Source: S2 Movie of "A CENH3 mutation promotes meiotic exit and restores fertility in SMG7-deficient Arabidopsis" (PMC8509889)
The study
The authors study how Arabidopsis thaliana pollen mother cells, the male cells that go through meiosis inside anthers, finish meiosis and move on to pollen development. They use smg7-6, a T-DNA insertion allele of SMG7, a gene already implicated in ending meiosis. Plants with this allele make reduced amounts of viable pollen.

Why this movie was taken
To follow meiosis over time in living smg7-6 cells; a separate movie shows wild type. The plants carry pRPS5A::TagRFP:TUB4, a red fluorescent tubulin that labels microtubules, shown here in grey; chromosomes are not labelled. A floral bud embedded in agarose was imaged by light sheet microscopy (10x objective, 561 nm laser), with one time point every 5 min. Single panel. Scale bar 20 µm. A clock is printed in the last frame (9h 45min) but is not visible in the first; what its zero refers to is not stated for the movie.

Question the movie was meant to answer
How are microtubules arranged in smg7-6 pollen mother cells over the course of the recording, when does the arrangement change, and do neighbouring cells behave alike?

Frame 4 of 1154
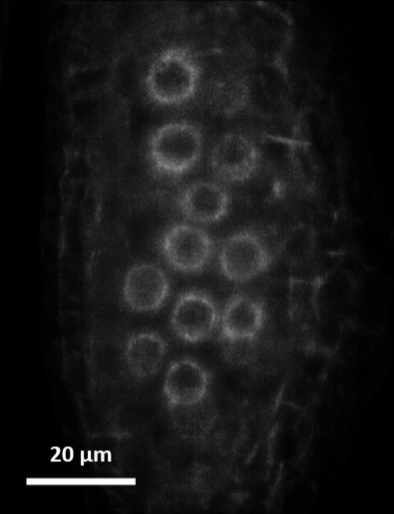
Pollen mother cells fill this anther locule, surrounded by anther wall tissue whose microtubules show as thin lines along cell edges. Each normally divides twice after one round of DNA replication. In wild-type Arabidopsis, one spindle separates homologous chromosomes, two spindles then separate sister chromatids, and microtubule arrays between the four nuclei guide a single late cytokinesis into a tetrad. The cell must then shut down its division machinery, chiefly CDK activity, rather than build spindles again. SMG7 is implicated in that exit, so the recording tests whether smg7-6 cells follow this sequence and then stop.

At present the cells are probably in late prophase I. TagRFP:TUB4 marks a ring roughly 8–9 µm across in each cell, around a dimmer centre that is most likely the nucleus, which excludes tubulin while its envelope is intact. One ring per cell, with no spindle in view, argues against a stage after meiosis I, although unlabelled chromosomes leave the stage inferred. About eleven cells share this arrangement, suggesting synchrony within the locule. Fainter or more filled rings are probably nuclei cut away from their midplane. The mutant shows no obvious microtubule abnormality yet, as expected if its defect lies at exit.

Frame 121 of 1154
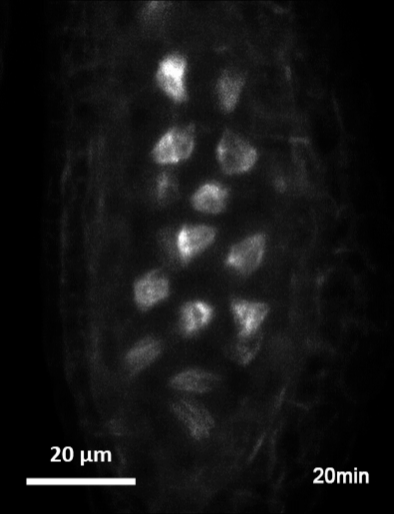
The pollen mother cells have entered the first meiotic division: nuclear envelopes have probably broken down, letting microtubules invade the former nuclear space and assemble spindles around the paired homologs. This supports the late-prophase reading. The perinuclear rings persisted and became thinner and crisper, then collapsed into compact, brighter TagRFP:TUB4 arrays, consistent with tubulin being concentrated into dense polymer.

The switch was fast and nearly synchronous, but not simultaneous. At clock zero a cell near the lower end of the locule already had a spindle while most others kept rings; by 20 min every clearly visible cell had converted. The lowest cells now have elongated, roughly bipolar spindles, whereas those farther up have polygonal arrays, some with dark gaps that may be chromosomes. These are probably earlier, multipolar intermediates, normal for plant meiotic spindles, which lack centrosomes, so they need not be a smg7-6 defect. Shared cytoplasm through channels between meiocytes, known in other work, could spread the entry signal.

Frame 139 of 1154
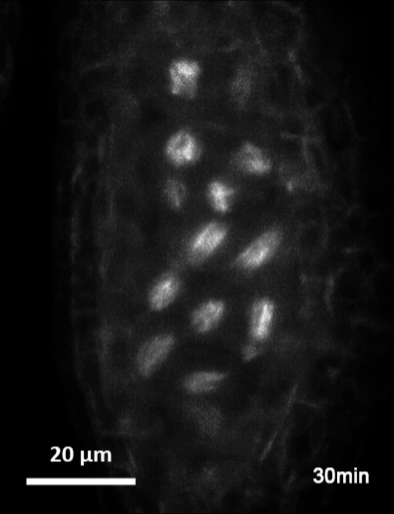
The pollen mother cells are resolving multipolar arrays into bipolar meiosis I spindles, which supports reading the polygons as normal assembly intermediates. In the middle of the locule, the triangular and angular TagRFP:TUB4 arrays first lost their corners, then became straight-sided spindles about 8–10 µm long by clock 30 min. One three-cornered array became a narrow spindle with bright lengthwise bundles. In other plant work, kinesin-14 motors gather minus ends into poles and kinesin-5 holds antiparallel microtubules apart. Similar sorting probably merges the extra poles here, so that each homolog pair can be pulled from two opposite sides.

Bipolarity has spread from the lower cells to the middle, while upper cells still have compact, irregular arrays. They probably lag by about 10 min, although some may be spindles seen end-on. The lower cells that were bipolar first show no midzone gap or split, so they are probably still in prometaphase or metaphase I. Nothing yet distinguishes smg7-6 from normal entry.

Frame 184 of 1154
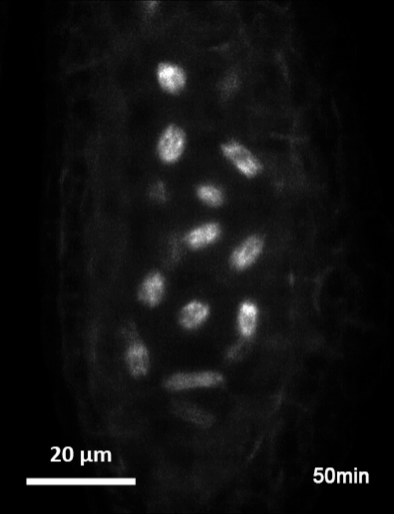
The pollen mother cells have largely finished building bipolar meiosis I spindles, and the upper cells have caught up. The array with a dark centre became a barrel about 7 µm long by clock 50 min, its upper-right neighbour a blunt spindle with lengthwise bundles, and the topmost cell's angular array a compact oval, perhaps seen partly end-on. This supports pole merging as normal assembly. Several mid-locule spindles became shorter and blunter, one shrinking from about 11 to 8 µm. Probably they are settling into metaphase I, where pull on paired homologs balances outward push, though tilt could contribute.

The lowest clearly visible cell has probably begun anaphase I. Its spindle stayed compact until late in the interval, then stretched quickly into a rod about 11 µm long and 3 µm wide, as expected if antiparallel microtubules slide apart once homologs release. Without labelled chromosomes or a visible midzone gap, rotation into the imaging plane remains possible. If it is anaphase, the lower end again leads, and nothing yet looks specific to smg7-6.

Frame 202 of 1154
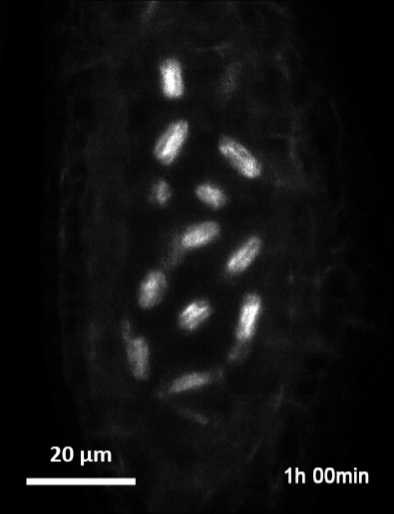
The pollen mother cells are probably beginning anaphase I, nearly together. By clock 1 h most clearly visible spindles had lengthened by about 1–2 µm within one imaging step, and most had narrowed: the topmost cell's rounded array became a straight-sided barrel about 8 µm long, and the next cell's spindle went from about 7 to 9 µm. A single spindle could look longer by turning into the imaging plane, but many spindles pointing in different directions should not do so at once. Sliding of antiparallel microtubules as homologs release is therefore likelier than tightening at metaphase. Sharper lengthwise TagRFP:TUB4 bundles, with dark channels in several cells, suggest microtubules gathered into kinetochore fibres and overlapping bundles.

The lowest clear cell seems to be further along: its rod shortened from about 11 to 8 µm and tapered, with only faint extensions at its ends, as expected if polar microtubules fade and a central bundle remains. A tilted metaphase spindle is still possible there. No cell shows a clear midzone gap, chromosomes are unlabelled, and nothing appears specific to smg7-6.

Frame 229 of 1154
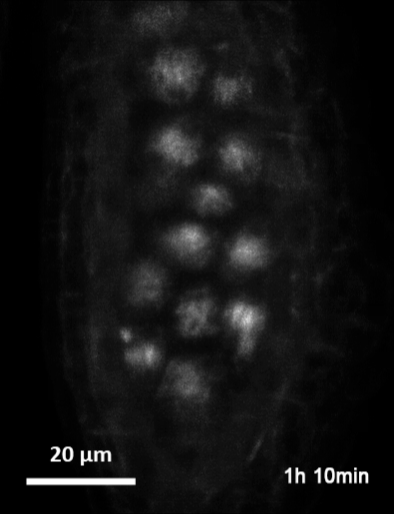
The pollen mother cells have probably gone through anaphase I and into telophase I, almost together. By early in the interval their spindles had narrowed and brightened. The brightest TagRFP:TUB4 then lay mid-spindle with dim polar ends, as expected if kinetochore fibres shorten while overlapping interzonal microtubules remain between separating homologs. Within clock 1 h to 1 h 10 min these bundles spread sideways from about 4 µm to 7–10 µm and dimmed into rounded, diffuse arrays.

The lowest cell and the topmost broadened first, the middle cells slightly later, so this exit is no longer a simple lower-to-upper sequence. The lowest cell's lead makes its earlier tapered rod more likely an anaphase central bundle than a tilted metaphase spindle. Falling CDK activity probably favours this outward, phragmoplast-like growth; in wild-type Arabidopsis it builds no wall after meiosis I. Spindle collapse without segregation cannot be excluded with chromosomes unlabelled, but the ordered sequence argues against it, and nothing looks distinctively mutant.

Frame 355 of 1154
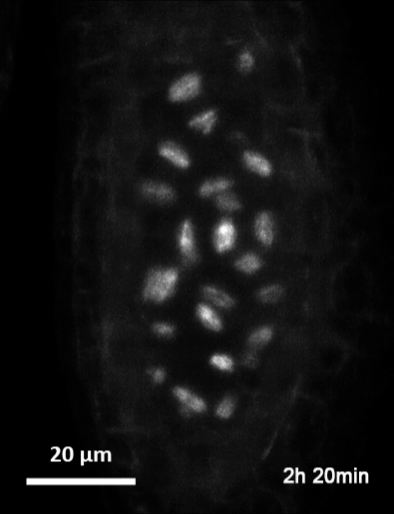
The pollen mother cells have passed through interkinesis and entered meiosis II, the division that separates sister chromatids. TagRFP:TUB4 arrays stayed broad and dim until about clock 1 h 30 min, then resolved by 2 h into arcs and rings around dark, probably nuclear, centres. Within another 10 min almost all had condensed into compact arrays, now mostly bipolar spindles about 4–7 µm long against a darker cytoplasm, as expected if rising CDK activity shifts tubulin from perinuclear arrays into spindles.

About 20 spindles stand where roughly a dozen arrays were, many in close pairs. That supports two chromosome sets per cell and makes spindle collapse without segregation at meiosis I unlikely. A larger spindle at the left may be two overlapping.

The lowest cell leads again, with compact spindles while its neighbours still had rings, so synchrony is close but imperfect. A second spindle round is normal, so any smg7-6 exit defect should appear later.

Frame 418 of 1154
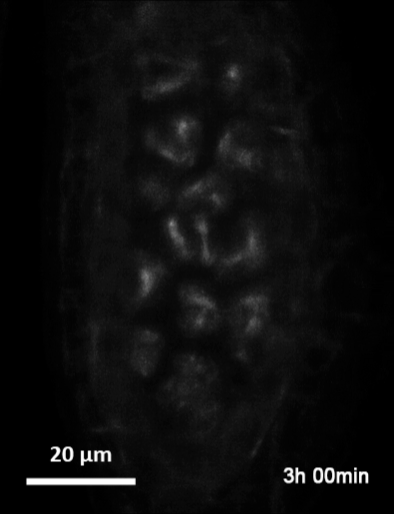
The pollen mother cells have gone through anaphase II and are entering telophase II, probably as sister chromatids separated and CDK activity fell. Most metaphase II spindles stayed compact until about clock 2 h 40 min, then within 10 min stretched from about 6–7 µm into rods 8–10 µm long and only about 2 µm wide. Now the rods are dimming and spreading into curved, hazy arrays, as expected when kinetochore fibres shorten and interzonal microtubules grow outward between separating nuclei.

Paired rods lie parallel or meet in L, T and V shapes, consistent with two differently tilted spindles per cell. The large left-hand spindle opened into a V, supporting two overlapping spindles; their apparent shared pole may be projection.

The lowest cell led again by roughly 10 min and now holds a dim mesh, probably early arrays around re-forming nuclei. Nothing looks mutant yet; whether these cells build division walls and stop remains untested.

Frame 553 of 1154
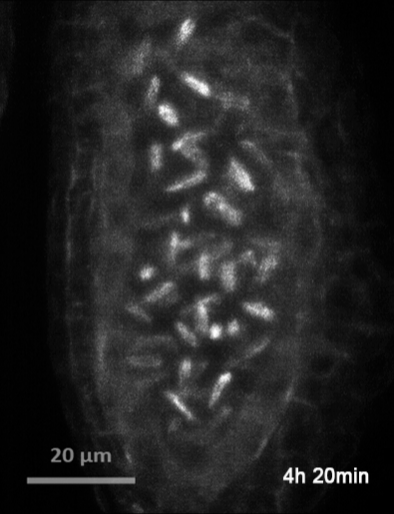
The smg7-6 pollen mother cells have failed to leave meiosis: instead of settling into tetrads, they have built spindles a third time. After anaphase II, the rods spread by clock 3 h 10 min into one broad, diffuse TagRFP:TUB4 mass per cell. Wild-type cells look much the same at this point: in the companion wild-type recording such masses persist for about three hours before separate perinuclear rings mark the tetrad. The mutant departs from about 3 h 30 min, when masses in the cells at both ends became meshes and rings, then broke into compact arrays that are now mostly narrow spindles about 4–7 µm long.

About 35–40 arrays are visible, exceeding the roughly 20 at meiosis II, and several cells hold three or four, as expected if each of four nuclei assembles one. Probably CDK activity rose again; with sister chromatids already separated and presumably unreplicated, these spindles may lack paired attachments to pull against. No clear partitions appeared beforehand, but wild-type cells show none this soon after meiosis II either, so re-entry has come before the time for cytokinesis rather than after a visible failure of it.

Neighbours re-enter nearly together, but the upper and lowest cells led, with separate arrays by about 3 h 50 min, while middle cells still had meshes and lagged by about 15–20 min.

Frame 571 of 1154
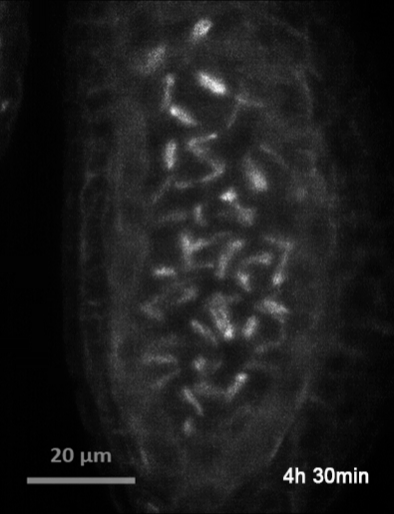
The smg7-6 pollen mother cells are consolidating their third set of spindles, and the lagging middle cells have nearly caught up. Their hazy TagRFP:TUB4 patches have resolved into narrow, mostly bipolar arrays about 4–7 µm long, probably by the same bundling and pole focusing used earlier. The close spacing of these entries supports a shared trigger across the locule.

Several neighbouring spindles now meet end to end. Three in an upper cell form a clear zigzag, two above them have closed into an L, and the middle cells show Y and hooked groups. Probably their poles are drawn together by microtubule cross-linkers such as kinesin-14 in undivided cytoplasm, although overlap in projection could mimic some contacts. One broad upper array separated into a bright, compact piece and a dimmer one, probably two spindles that had overlapped.

There is no coordinated stretching into rods, so anaphase-like exit has not visibly begun.

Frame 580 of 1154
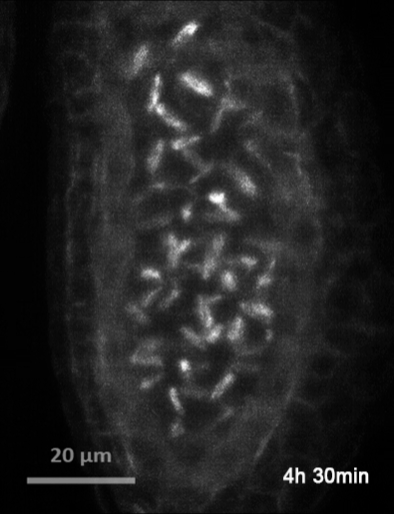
The smg7-6 pollen mother cells are holding their third set of spindles and still refining them, with no coordinated exit. One imaging step has probably passed, since the clock still reads 4 h 30 min. Most TagRFP:TUB4 arrays remain compact, about 4–7 µm long, apart from a shared shift of the whole anther. The topmost spindle has narrowed and lengthened slightly to about 6 µm, and the lagging middle cells now show shorter, more distinct bars where patches were hazy, consistent with continued bundling.

The contacts between spindles differ in stability. The upper L remains joined at its corner, favouring a real pole-to-pole association, probably in shared cytoplasm. The zigzag below keeps its corners, but its upper arm has brightened while the lower ones have dimmed and shortened, most likely through tilting out of the imaging plane. Without labelled chromosomes, this metaphase-like hold cannot be tied to failed chromosome attachment.

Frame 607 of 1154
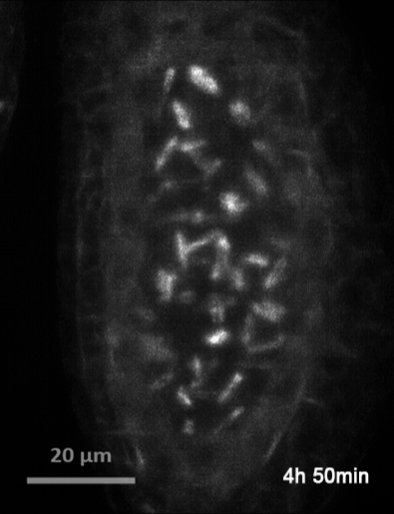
Most smg7-6 pollen mother cells still hold their third set of spindles at clock 4 h 50 min, but the spindles are swinging and regrouping within each cell. The topmost cell is probably the first to leave: its two spindles faded within about one imaging step near 4 h 40 min, leaving haze, while spindles just below stayed sharp and bright. A local focus change could mimic this. Elsewhere there is no coordinated stretch into rods, so CDK activity probably remains high. The hold has reached about an hour in the cells that entered first, against roughly 40–50 min at meiosis II, so the spindle state may be lengthening.

Regrouping is clearest mid-locule, where a Y-shaped group opened into a V before one arm reached the neighbouring rod, making a bent chain. To its lower right, three spindles now form an open box. Free poles in undivided cytoplasm could be captured by microtubule cross-linkers. Elsewhere, paired arrays became single compact masses, either by merging or by turning end-on.

The upper L has come apart at its corner, so its contact was transient or a projection, contrary to my earlier reading. The zigzag's upper corner persists.

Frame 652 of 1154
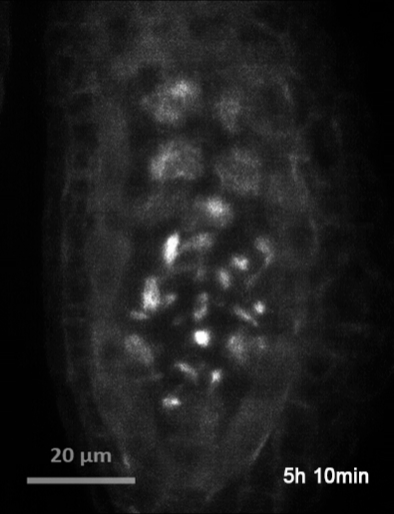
The upper smg7-6 pollen mother cells are leaving their third spindle round, while most middle and lower cells still hold theirs. Around clock 4 h 50 min some upper spindles thinned and lengthened slightly. By 5 h they were dimming into arcs and haze, and by 5 h 10 min several cells each held one broad, diffuse TagRFP:TUB4 mass about 8–10 µm wide. Focus drift alone would not readily create these rounded masses, which resemble those after anaphase II. Probably CDK activity has fallen locally, so the cycle can still switch off; chromosome separation remains unknown. One mass spanning several former spindles also supports undivided cytoplasm.

Mid-locule, the bent chain lost its right arm while its left spindle became brighter and compact. The open box broke up, and its cell now shows haze beside small rods, possibly early exit. Upper cells entered this round early, so exit partly follows entry order, but the gap between neighbours has widened, suggesting weaker coupling than during meiosis II.

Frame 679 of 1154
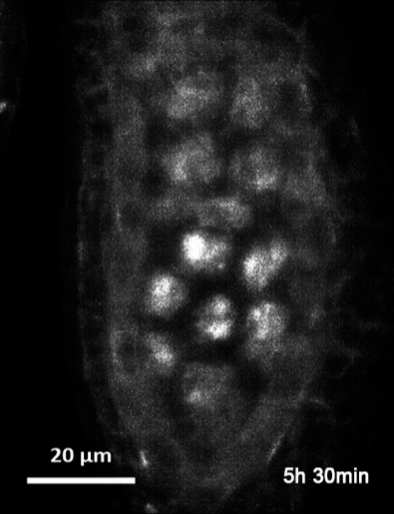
The remaining smg7-6 pollen mother cells have now left the third spindle round, so this exit has spread through the locule rather than stopping with the upper cells. At clock 5h 20min the middle and lower cells still held spindles. The left-hand one had stretched from about 5 to 7 µm, and the lowest cell had thin, curved rods, while the right-hand trio stayed short. Probably within one imaging step, nearly all of these spread into rounded TagRFP:TUB4 masses, as expected if CDK activity fell and spindle microtubules reorganised. Uneven stretching suggests exit did not require a uniform anaphase-like elongation; chromosome separation remains unknown. These cells kept spindles for roughly 80–100 min, about twice the 40–50 min of meiosis II, as might happen if single chromatids cannot make paired attachments and a checkpoint delays exit.

Exit came roughly 15–20 min after the upper cells, but close together among these neighbours, so coupling is delayed across the locule rather than lost. Bright lobes inside several masses are probably spindle remnants. Clear partitions are still absent. The upper cells stay diffuse, but after anaphase II spindles returned within about an hour, so permanent exit cannot yet be claimed.

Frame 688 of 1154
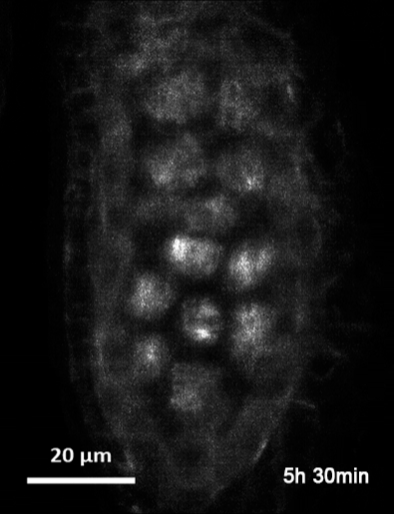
The smg7-6 pollen mother cells are dismantling what remained of their third spindles, and the middle and lower cells are moving toward the diffuse state already reached by the upper ones. Across roughly one imaging step, the brightest TagRFP:TUB4 lobes faded while the surrounding haze widened. The upper-middle cell's dense lobe shrank to a narrow streak as its whole array grew from about 9 to 10 µm, and the left-hand cell became nearly even. This supports reading the lobes as spindle remnants, with tubulin probably redistributing into a looser cytoplasmic network as CDK activity falls.

Dispersal is uneven: the lower-middle cell still has a bright band and a fainter one across a dark gap. The gap may hold chromosomes or a re-forming nucleus, or simply separate two former spindles; it is not evidence of a division wall.

The upper cells remain diffuse, with no new spindles or clear rings, so neither permanent exit nor a fourth round can yet be claimed.

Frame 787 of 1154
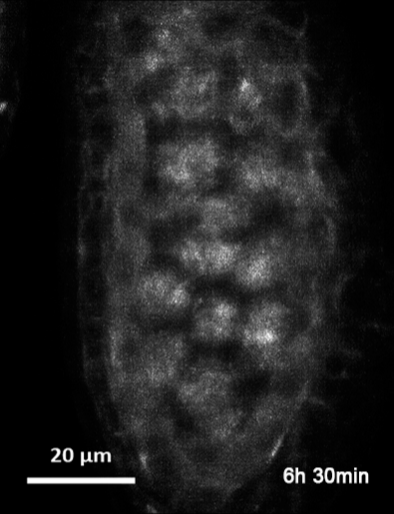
The smg7-6 pollen mother cells finished clearing their third spindles, then spent much of the hour in a diffuse, interphase-like state, and some may now be gathering microtubules again. The last TagRFP:TUB4 remnants, including the bright band in the lower-middle cell, faded by about clock 6 h, leaving dim, even masses. This confirms that the bright lobes were spindle remnants. The spindle-free state has now outlasted the roughly 45–60 min seen after anaphase II, by little in the middle cells and by more in the upper ones, so any renewed rise in CDK activity is probably slower.

From about 6 h 20 min, an upper right-hand cell developed a bright patch. By 6 h 30 min the left-hand and lower-right cells also had dense patches, and one middle cell had two lobes. Wall tissue brightened too, so only this local clumping suggests reorganisation; overall brightness does not. Neither clear rings nor bipolar spindles have formed, so a fourth round is possible but unproven. Most cells still hold one continuous mass, without visible partitions.

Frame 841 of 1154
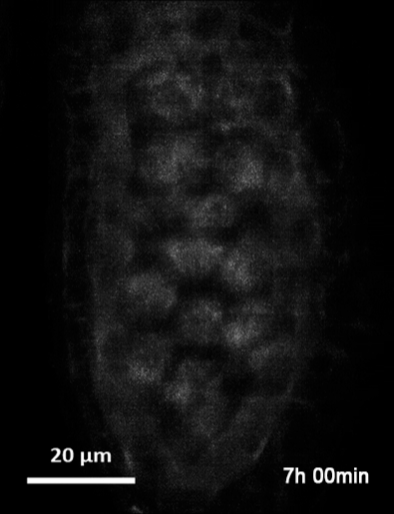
The smg7-6 pollen mother cells remain in their diffuse, interphase-like state and have not turned last hour's dense patches into spindles. The patches loosened instead: the middle cell's two TagRFP:TUB4 lobes blended into one band by clock 6 h 40 min, and the lower-right cell's bright spot faded by 6 h 50 min. My suggestion that these patches might begin a fourth round is therefore weakened; they were probably short-lived bundles. Wall tissue dimmed too, so the overall loss of signal need not mean microtubule loss.

Some cells show a coarser mesh with dark pockets, including the upper right-hand cell around 6 h 40 min and the topmost large cell now. These pockets may be nuclei excluding tubulin, but similar meshes preceded the third spindles, so re-entry remains possible. The pause has lasted over 90 min, against roughly 45–60 min without spindles after anaphase II, suggesting that CDK activity is staying low or rising slowly. No clear division walls are apparent.

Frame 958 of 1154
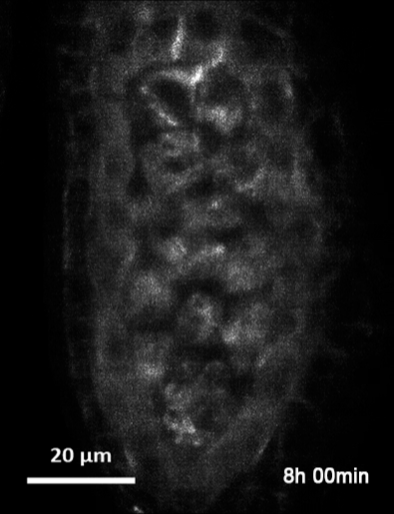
The smg7-6 pollen mother cells are ending their long diffuse pause unevenly, and those at the top of the locule are probably starting a fourth spindle round. The first sign lay above the uppermost large cell: at about clock 7 h 10 min a compact TagRFP:TUB4 bar appeared where the topmost cell's third-round spindle had been, held for some 45 min, then thinned to a line about 6–8 µm long. Its place and long hold fit a spindle in that topmost meiocyte better than a somatic phragmoplast, although a dividing wall cell cannot be excluded.

Below it, dim masses and coarse meshes persisted until about 7 h 40 min. By 7 h 50 min bright bands abruptly outlined dark compartments, meeting in a Y-shaped junction that persists at 8 h. The second-row left cell now has bands flanking a dark slit, and the lowest cell has clustered bright foci. Meshes and rings gathered around dark, probably nuclear, pockets just before the third spindles, so renewed spindle assembly is likelier here than cytokinesis; in the wild-type recording, cells reaching tetrads instead gain one separate perinuclear ring per future spore. Phragmoplast-like arrays remain possible because neither nuclei nor walls are labelled. Middle cells mostly remain diffuse, though two now hold brighter patches, so neighbours differ again.

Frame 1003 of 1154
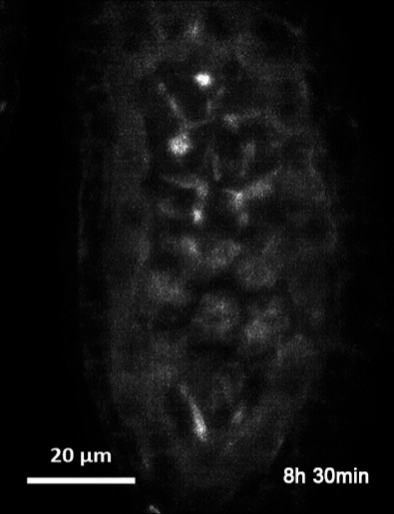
The upper and lowest smg7-6 pollen mother cells have probably re-entered division and built a fourth set of spindles. From clock 8 h to 8 h 20 min, their meshes and bands condensed first into dense TagRFP:TUB4 patches, then into thin rods, forks and compact balls about 3–4 µm wide, possibly end-on spindles, while the surrounding cytoplasm darkened. The lowest cell's foci aligned into a rod about 10 µm long. The third round began with the same mesh-to-patch-to-spindle sequence, which strengthens the case for spindle re-entry, although lines between dark compartments could still include phragmoplast-like arrays.

Condensation started in the topmost cells and reached the rows below over about 20 min, while middle cells remain diffuse or ring-like. Both ends also led the third round, but their lead is now longer. Probably CDK activity rises again, with weaker coupling between cells. Many spindles are thin and joined at angles, consistent with few chromosomes per spindle and shared cytoplasm, but chromosomes are unlabelled.

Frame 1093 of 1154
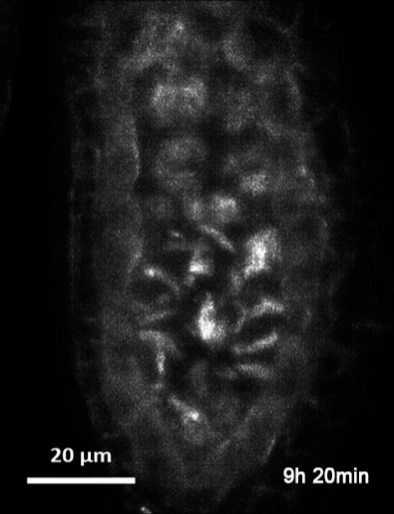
The smg7-6 pollen mother cells are now in opposite phases: upper cells have left their fourth spindle round while middle cells enter it. By clock 8 h 40 min, the upper-left ball had become a rod, supporting a spindle seen end-on. The topmost cell then spread into one broad, lobed TagRFP:TUB4 mass by 8 h 50 min, and exit moved down through the upper rows over about 30 min, as expected if CDK activity fell.

The middle cells' diffuse masses broke into meshes and wedges around 8 h 50 min, then sharpened from about 9 h into thin, often curved rods about 6–8 µm long, beside a few broad arrays. The repeated sequence strengthens the case for a fourth round. Entry trailed the upper cells by about 40–60 min, against about 15–20 min in round three, so each cell's cycle probably runs increasingly independently.

The lowest cell's long rod faded by 9 h; its later short bar could be remaining microtubules or another spindle drifting into view.

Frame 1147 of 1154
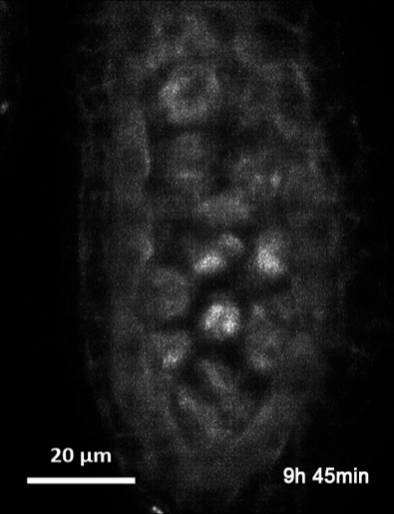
The middle smg7-6 pollen mother cells are leaving their fourth spindle round, probably as CDK activity falls again, and most of the locule is returning to diffuse arrays. Cells with several thin rods left first. By the second half of the interval, the left-hand pair and right-hand trio passed through arcs or a ring into rounded, dim TagRFP:TUB4 masses. Their rods had lasted roughly 30–40 min, close to a meiosis II hold, so they were probably real spindles rather than passing bundles. Cells with compact, bright spindles followed: two narrowed into rods by clock 9 h 40 min, then broadened within about 5 min, while the central wedge split lengthwise and rounded into a lobed mass about 7 µm wide.

The topmost cell, which exited earlier, now has a ring about 10 µm across around a dark, possibly nuclear, centre. Similar rings preceded earlier spindles, but a fifth round is unproven. Without clear partitions, these cells repeatedly switch spindles off yet show no lasting exit, while neighbours lose synchrony.

